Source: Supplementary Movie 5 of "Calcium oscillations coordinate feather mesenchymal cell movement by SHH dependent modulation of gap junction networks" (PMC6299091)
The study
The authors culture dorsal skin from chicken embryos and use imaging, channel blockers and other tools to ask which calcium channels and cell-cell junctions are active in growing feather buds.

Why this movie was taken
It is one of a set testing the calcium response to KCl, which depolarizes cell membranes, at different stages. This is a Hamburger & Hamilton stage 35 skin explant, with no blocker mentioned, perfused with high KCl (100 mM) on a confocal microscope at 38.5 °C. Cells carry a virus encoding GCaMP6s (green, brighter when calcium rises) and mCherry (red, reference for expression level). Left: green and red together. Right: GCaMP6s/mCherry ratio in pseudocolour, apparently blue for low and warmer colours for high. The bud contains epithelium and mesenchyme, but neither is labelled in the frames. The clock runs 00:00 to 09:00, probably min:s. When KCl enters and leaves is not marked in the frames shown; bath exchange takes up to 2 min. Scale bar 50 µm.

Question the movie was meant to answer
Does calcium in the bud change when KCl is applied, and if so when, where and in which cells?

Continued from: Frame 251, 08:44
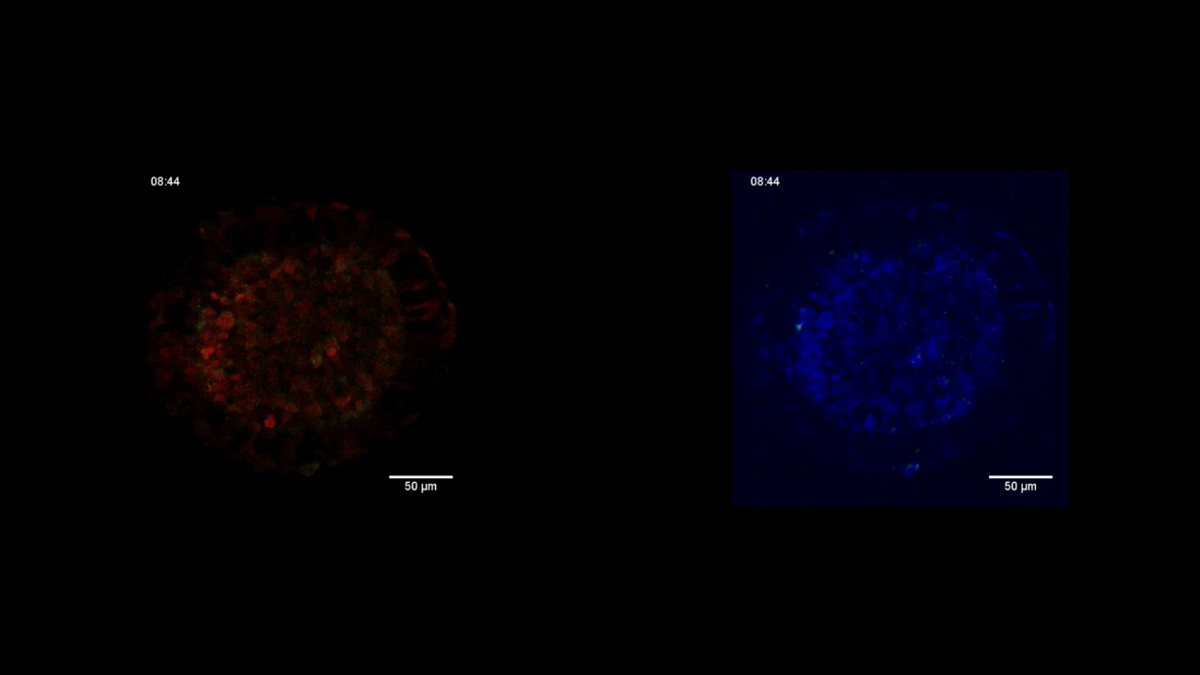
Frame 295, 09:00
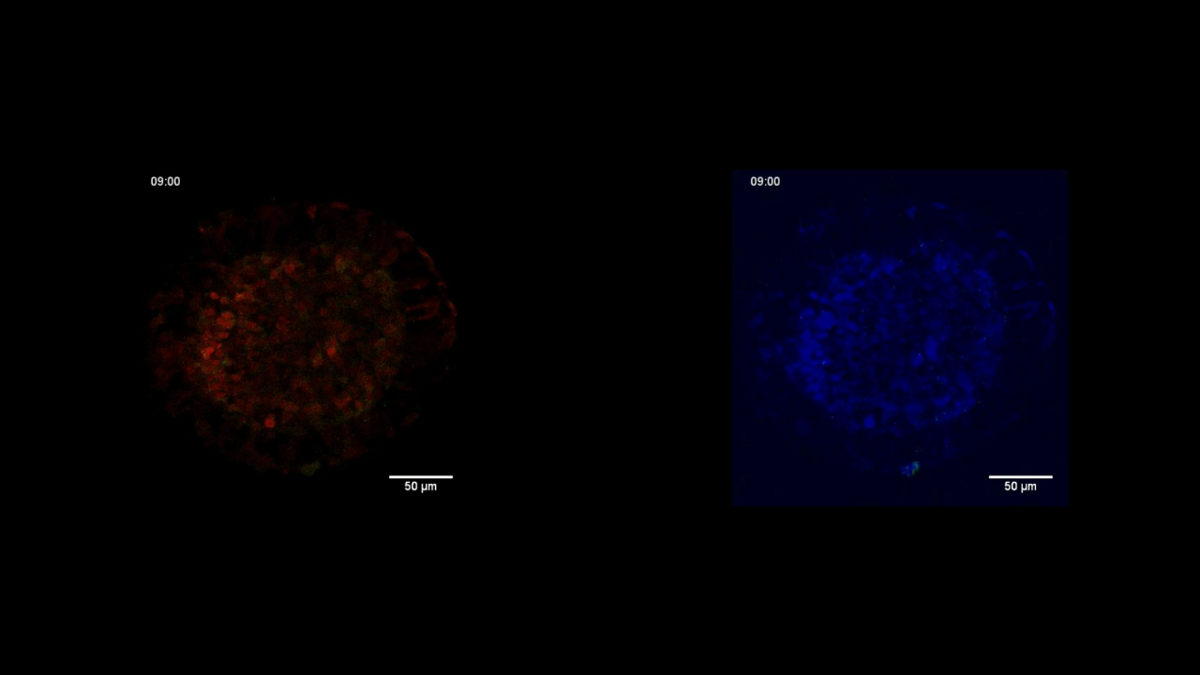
The core cells end the recording at or very near resting calcium, about four minutes after the KCl label went off, with core GCaMP6s matching its level at 00:00. Both cells that were pulsing at 08:44 are quiet or nearly so by 08:57, with mCherry still marking the area, so those were transients that ended rather than unfinished recovery. Another small site on the mCherry-rich flank lights at about 08:54 and is nearly gone by 09:00. It may be a brief spontaneous release, but it is smaller than a cell and could be noise. The clock then stops at 09:00, so the later stillness is a held image, not calcium stability.

Over the whole movie, KCl evoked a slow, reversible, core-wide rise, without a general response in the outer zone. Depolarization opening voltage-gated channels in mesenchyme explains this best, and the authors' legend also places the response in mesenchyme. A companion bud given nifedipine supports the route, since KCl roughly doubles its core ratio, against about a sevenfold rise here; different buds and a drifting mCherry signal make that comparison rough. A small outer-margin cluster still reads high, as one did before KCl, so its signal is probably unrelated to the stimulus.

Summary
The feather bud contains a packed core, mesenchyme according to the authors' legend, whose cells turn membrane depolarization into a slow, reversible calcium load. At rest (00:00 to 02:00) GCaMP6s is faint and the ratio low, apart from a brief sub-cellular transient near 00:40. The KCl label appears at 02:00, and core GCaMP6s starts climbing about 40 s later, at nearly the same time in the centre and on both sides, without a travelling front. The ratio shows this first along one part of the rim, largely because mCherry is weak there. Half of the rise is reached by about 03:50, and by 04:06 the whole core is raised. Calcium levels off by about 05:10 at roughly six times the starting GCaMP6s, with raised cytoplasm around low-ratio centres that are probably nuclei. The label disappears at 05:03, but clear decline begins only around 06:00, fitting slow potassium washout followed by repolarization and pumping. About 40% of the rise remains at 06:47, with the centre a few seconds ahead and a few rim and interior groups of cells tens of seconds behind, and the core is near baseline by 09:00. Voltage-gated calcium entry is the likely route, though store release could contribute. The outer zone, probably epithelium, shows no general response.

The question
Yes: calcium rises after KCl, about 40 s after the label appears, and recovers after it goes. The movie answers when and where clearly for this explant: 00:00 shows the low baseline, 03:34 the accelerating rise, 05:22 the plateau throughout the core, 06:47 recovery and 09:00 the return. GCaMP6s rises about sixfold while mCherry changes by about a quarter, so focus or expression alone cannot explain it. Which cells respond is answered only partly by the frames: core cells respond and outer cells mostly do not, but no marker identifies the tissues, and the name mesenchyme comes from the legend. Outer cells can report calcium, since a few pulse here and some light strongly in a companion bud given calcium after store depletion. The exact delay is uncertain because bath exchange is slow. Companion buds bear on mechanism: nifedipine leaves only about a twofold rise in core ratio and carbenoxolone leaves almost none, against about sevenfold here, so voltage-gated channels and probably gap junctions both matter. An osmotic contribution remains untested without a salt control.

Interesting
1. Some cells are slow to recover: a rim cluster by about 10 to 15 s and an interior patch by nearly 30 s at half-recovery. They were not recruited first; the interior patch also rose late, and across the core later or larger rises weakly predict later falls. I am fairly sure of the timing, less of its cause, which could be local potassium washout, channel content or pumping. Stepped KCl doses with voltage imaging, followed by channel staining, could separate these.

2. Isolated cells pulse while most neighbours stay quiet: two adjacent outer cells about 3 s apart at 02:25 to 02:28, a third outer site at 02:31, and several core cells from about 08:09 to 08:50. They may be spontaneous transients, although KCl or stress could trigger them, and the outer pair could be coupled. I am fairly sure of the pulses, unsure of their origin. Long unstimulated recordings, with store depletion or channel block, would test this.

3. Core cells respond almost in step: most small areas reach half of their rise within about 25 s of each other, with no front. A shared bath stimulus explains this, but so could strong electrical coupling, and the flat companion bud under carbenoxolone argues that coupling helps, though that drug has other targets and its bud started from a raised ratio. In other work, dye passes between cells through gap junctions in early feather skin, and Cx43 is the most abundant of its connexins (PMC11161087). Confidence that there is no slow wave is good; confidence that relay plays no part is low. Depolarizing one cell while imaging its neighbours would test it.

